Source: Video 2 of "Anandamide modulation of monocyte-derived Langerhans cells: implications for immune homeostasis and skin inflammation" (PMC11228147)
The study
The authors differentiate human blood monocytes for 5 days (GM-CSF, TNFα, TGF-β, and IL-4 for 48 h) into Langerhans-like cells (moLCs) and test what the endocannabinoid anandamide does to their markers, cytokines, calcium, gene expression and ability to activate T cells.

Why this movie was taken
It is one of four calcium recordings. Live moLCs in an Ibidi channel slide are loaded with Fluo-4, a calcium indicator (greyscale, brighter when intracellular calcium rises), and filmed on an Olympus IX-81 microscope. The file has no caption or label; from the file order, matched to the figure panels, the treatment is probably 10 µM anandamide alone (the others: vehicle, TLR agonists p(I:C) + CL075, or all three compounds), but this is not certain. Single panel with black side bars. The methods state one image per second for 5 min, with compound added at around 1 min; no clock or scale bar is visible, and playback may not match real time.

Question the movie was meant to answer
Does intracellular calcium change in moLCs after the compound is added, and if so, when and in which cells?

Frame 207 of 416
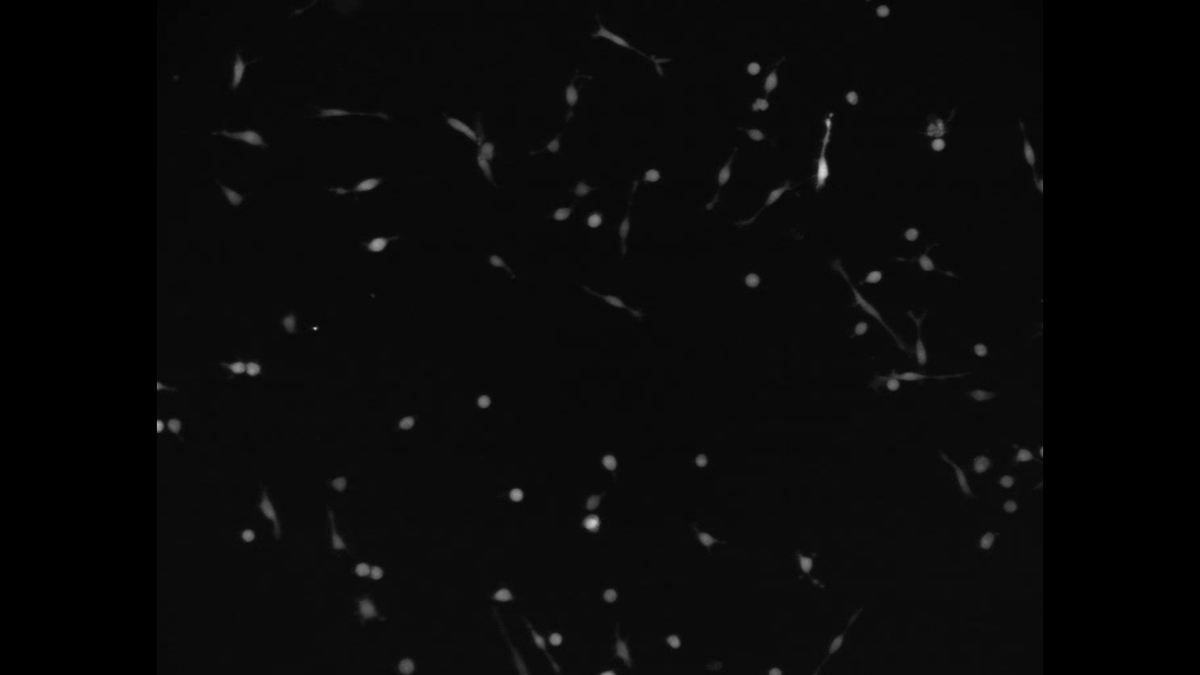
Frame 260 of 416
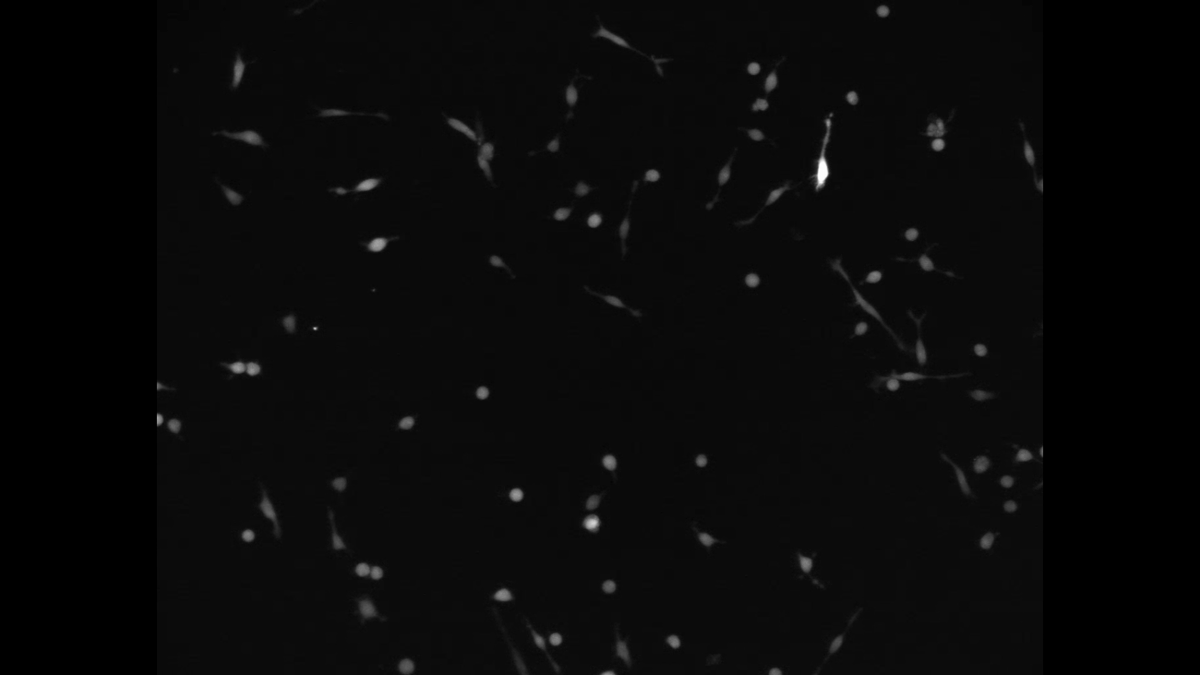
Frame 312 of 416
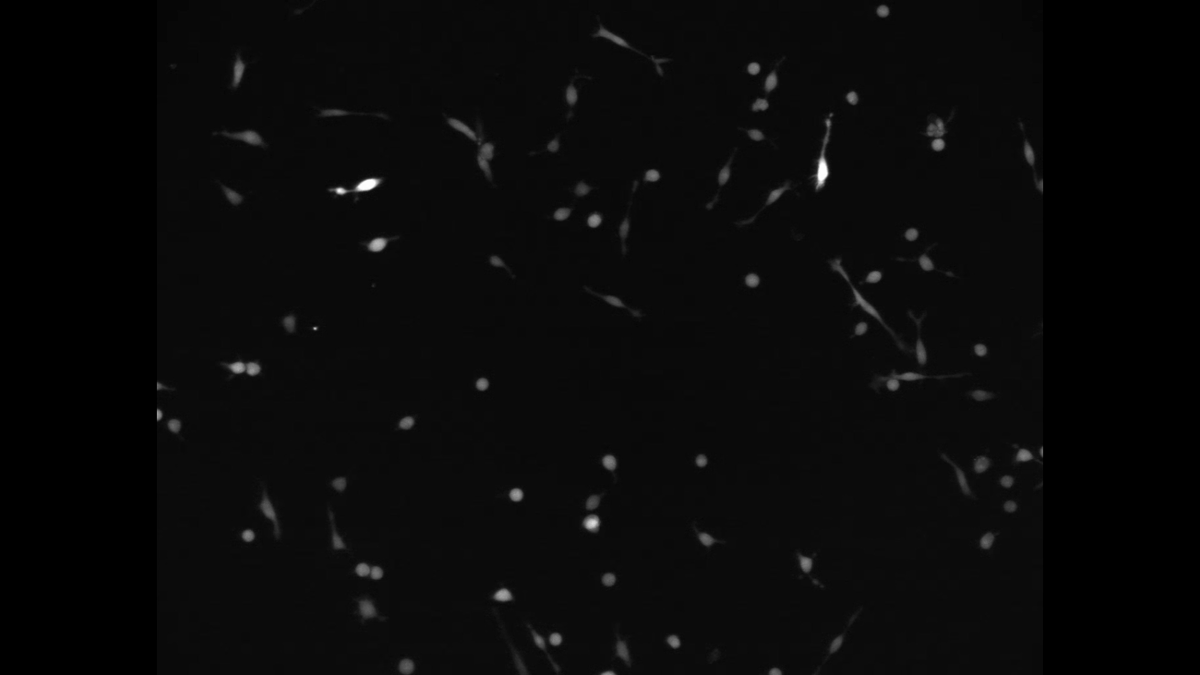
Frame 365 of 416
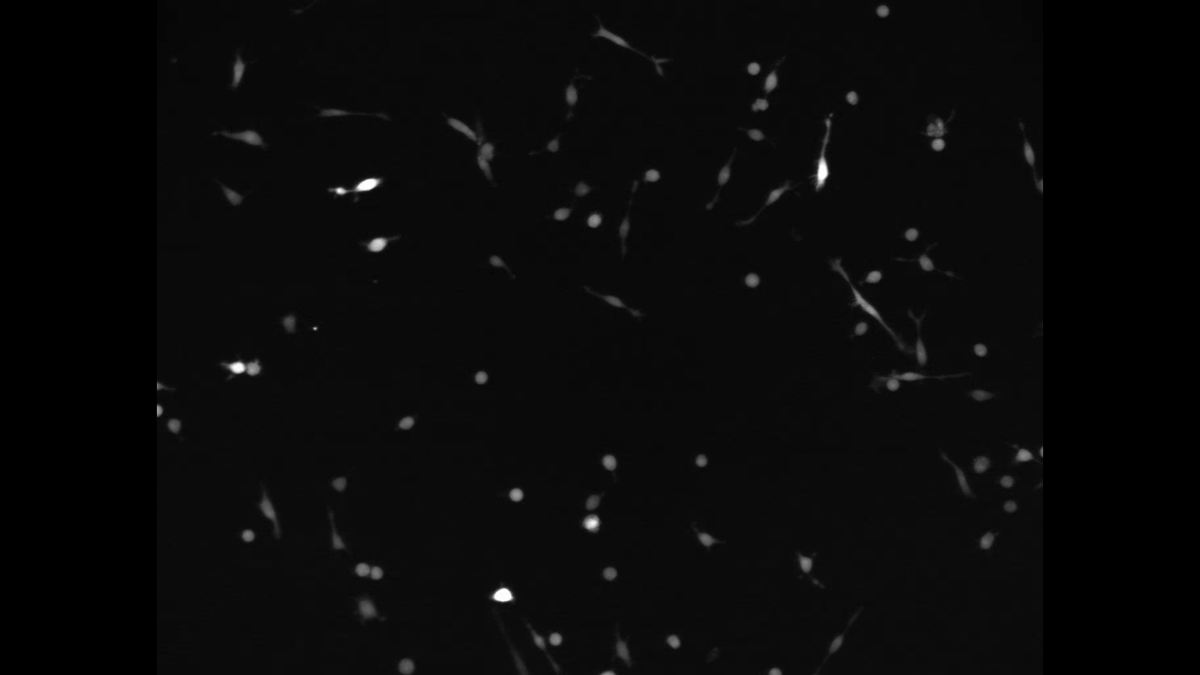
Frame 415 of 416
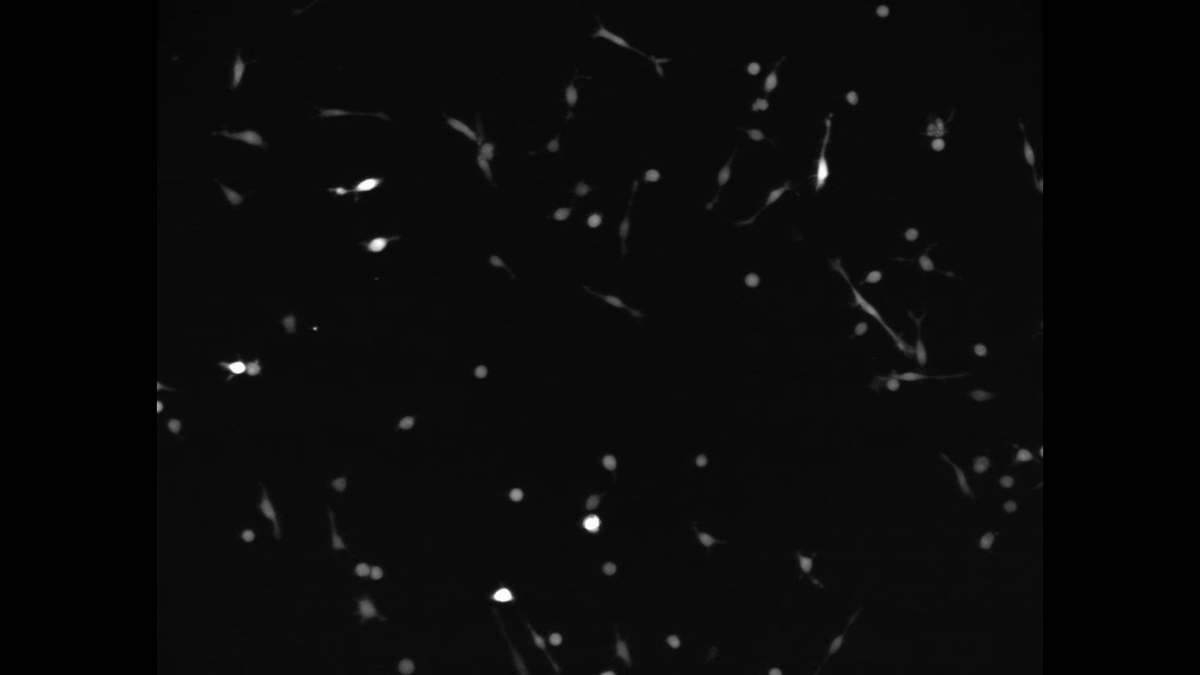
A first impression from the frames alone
High calcium moves from one end of a single cell to the other over more than 100 frames, and the starting end falls. Seen and measured in the notes: the upper process creeps first, doubles by about 237 and peaks near 301. The body peaks near 364. The lower end barely moves until after 312, then reaches nearly four times its start by 415 while the upper process falls. Established: regenerative calcium waves usually cross a cell within seconds to tens of seconds. Inference: the order looks like a slow relay of entry sites or a moving zone of store depletion, since diffusion from a fixed source would leave the source end highest. Slow diffusion combined with shutdown at the source remains possible, as do dye redistribution and thickness change.

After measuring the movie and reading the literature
Calcium lights one cell in delayed stages
In one long Langerhans-like immune cell, probably exposed to anandamide, calcium rose in one arm, then in the body, then about 40 seconds later in the other arm while the first arm faded, whereas two other spindle cells in the same movie lit end to end within about 15 seconds.

One claim from my first draft did not survive: that the last rise begins at the cell's far tip. Fits at four strip widths put it at 188-189.5 s along the lower arm, with errors of 0.3-0.7 s, and the lag range includes zero. Source channels and store depletion were never testable in this movie.

What is seen is solid for one cell. The file repeats images, about 195 distinct ones in 416 frames, so a frame is about 0.47 s. Drift is at most 0.3 px, the cell is not clipped, its width is nearly steady and neighbours end 0-18% up. The upper arm rises threefold, peaks near frame 312 and falls to twofold. The body peaks near frame 355. The lower arm reaches about 3.5-fold and is still climbing. On distinct images the upper arm steps at about 108 and 133 s, the body follows as a front of about 6 px/s at 143-149 s, and the lower arm jumps at about 188 s.

Is it diffusion with the source shutting off, which the first reader left open? That can explain slow climbs. With five starting positions and free gain, it still predicts 1.70-1.76 dF/F0 near the tip against 2.54 seen. The model is simple and the arm dim, so this favours a late local source without proving it. A regenerative wave that stalls at thin stretches remains possible.

How common is it? I measured seven responders along an axis. In this movie one arm leads in 3 of 3 spindle cells and 0 of 2 compact ones, but the other two spindles are crossed in about 15 and 10 s. In Video 4 one long cell has an end and a swelling ahead of its body, though its steepest slopes coincide; the other has its body slightly ahead, with clipping. The full slow sequence is therefore 1 of 7. Videos 1 and 3 had no elongated responder, so they are no control for order.

The paper plots one line per cell, and its supplement holds no calcium data. Nearest in print is microglia, where calcium is process-led, compartmentalised and often directed. What is left as new is a single human moLC, probably under anandamide, whose parts rise tens of seconds apart. It is a new case of a known kind, of modest interest. Longer ratiometric recordings of many spindle cells, with outside calcium removed or stores blocked, would decide the cause.

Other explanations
1) Diffusion from the upper arm plus source shutdown. For: early slow climbs in body and lower arm; the start does fall; before 182 s one fit has rms 0.10. Against: it misses the last jump by about a third to two fifths of dF/F0. About 15% as the whole account; likely as the slow part.
2) One regenerative wave that pauses at thin stretches. For: the body front, and two neighbouring spindle cells that are crossed from one end to the other in about 15 and 10 s. Against: the upper step is nearly uniform, and waits of tens of seconds need an added cause. No longer excluded by a reverse direction, since that failed. About 35%, overlapping with the best account.
3) Dye movement, thickness or focus. For: no ratio dye. Against: steady width, drift 0.3 px or less, stable neighbours. About 5%.
4) A second faint cell at the lower tip, or contact with the vertical neighbour. For: they touch. Against: that neighbour rises only 10%. Separate cell under 5%; contact as trigger untested.
5) Repeated frames. They alter only the clock; timing was redone on distinct images.

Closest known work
PMC12772526 (opened in parts), nearest: microglia in vivo; calcium events mostly in processes, usually local, often directed toward or away from the soma when they spread, limited at branch points. Same: process-led, compartmentalised calcium in a myeloid cell. Differs: living mouse brain; soma-intruding events left out of the direction analysis. Left as new: one human moLC with arm, body and far arm rising over about 80 s.
PMC6045568 (opened in parts): model in which geometry decides whether dendritic calcium waves persist or abort. Differs: waves of about 1 um/ms, neuron model.
PMC13754233 (not opened, abstract opening): fire-diffuse-fire in heart cells.
PMC11228147 (source, opened in parts): delayed whole-cell transients only.

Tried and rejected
Rejected: my earlier claim that the last jump starts at the tip and runs back; three simple timings suggested it, but logistic fits and the lag test do not separate it from a simultaneous rise. Unregistered Video 4 maps gave false crescents from 2-5 px drift, so registered kymographs were used. Late edge blobs in Videos 1 and 4 were not counted. Body timing in cells clipped at grey 255 is approximate. One bootstrap failed and was rerun. Searches on wave speed classes returned mostly physics; the limit was reached.

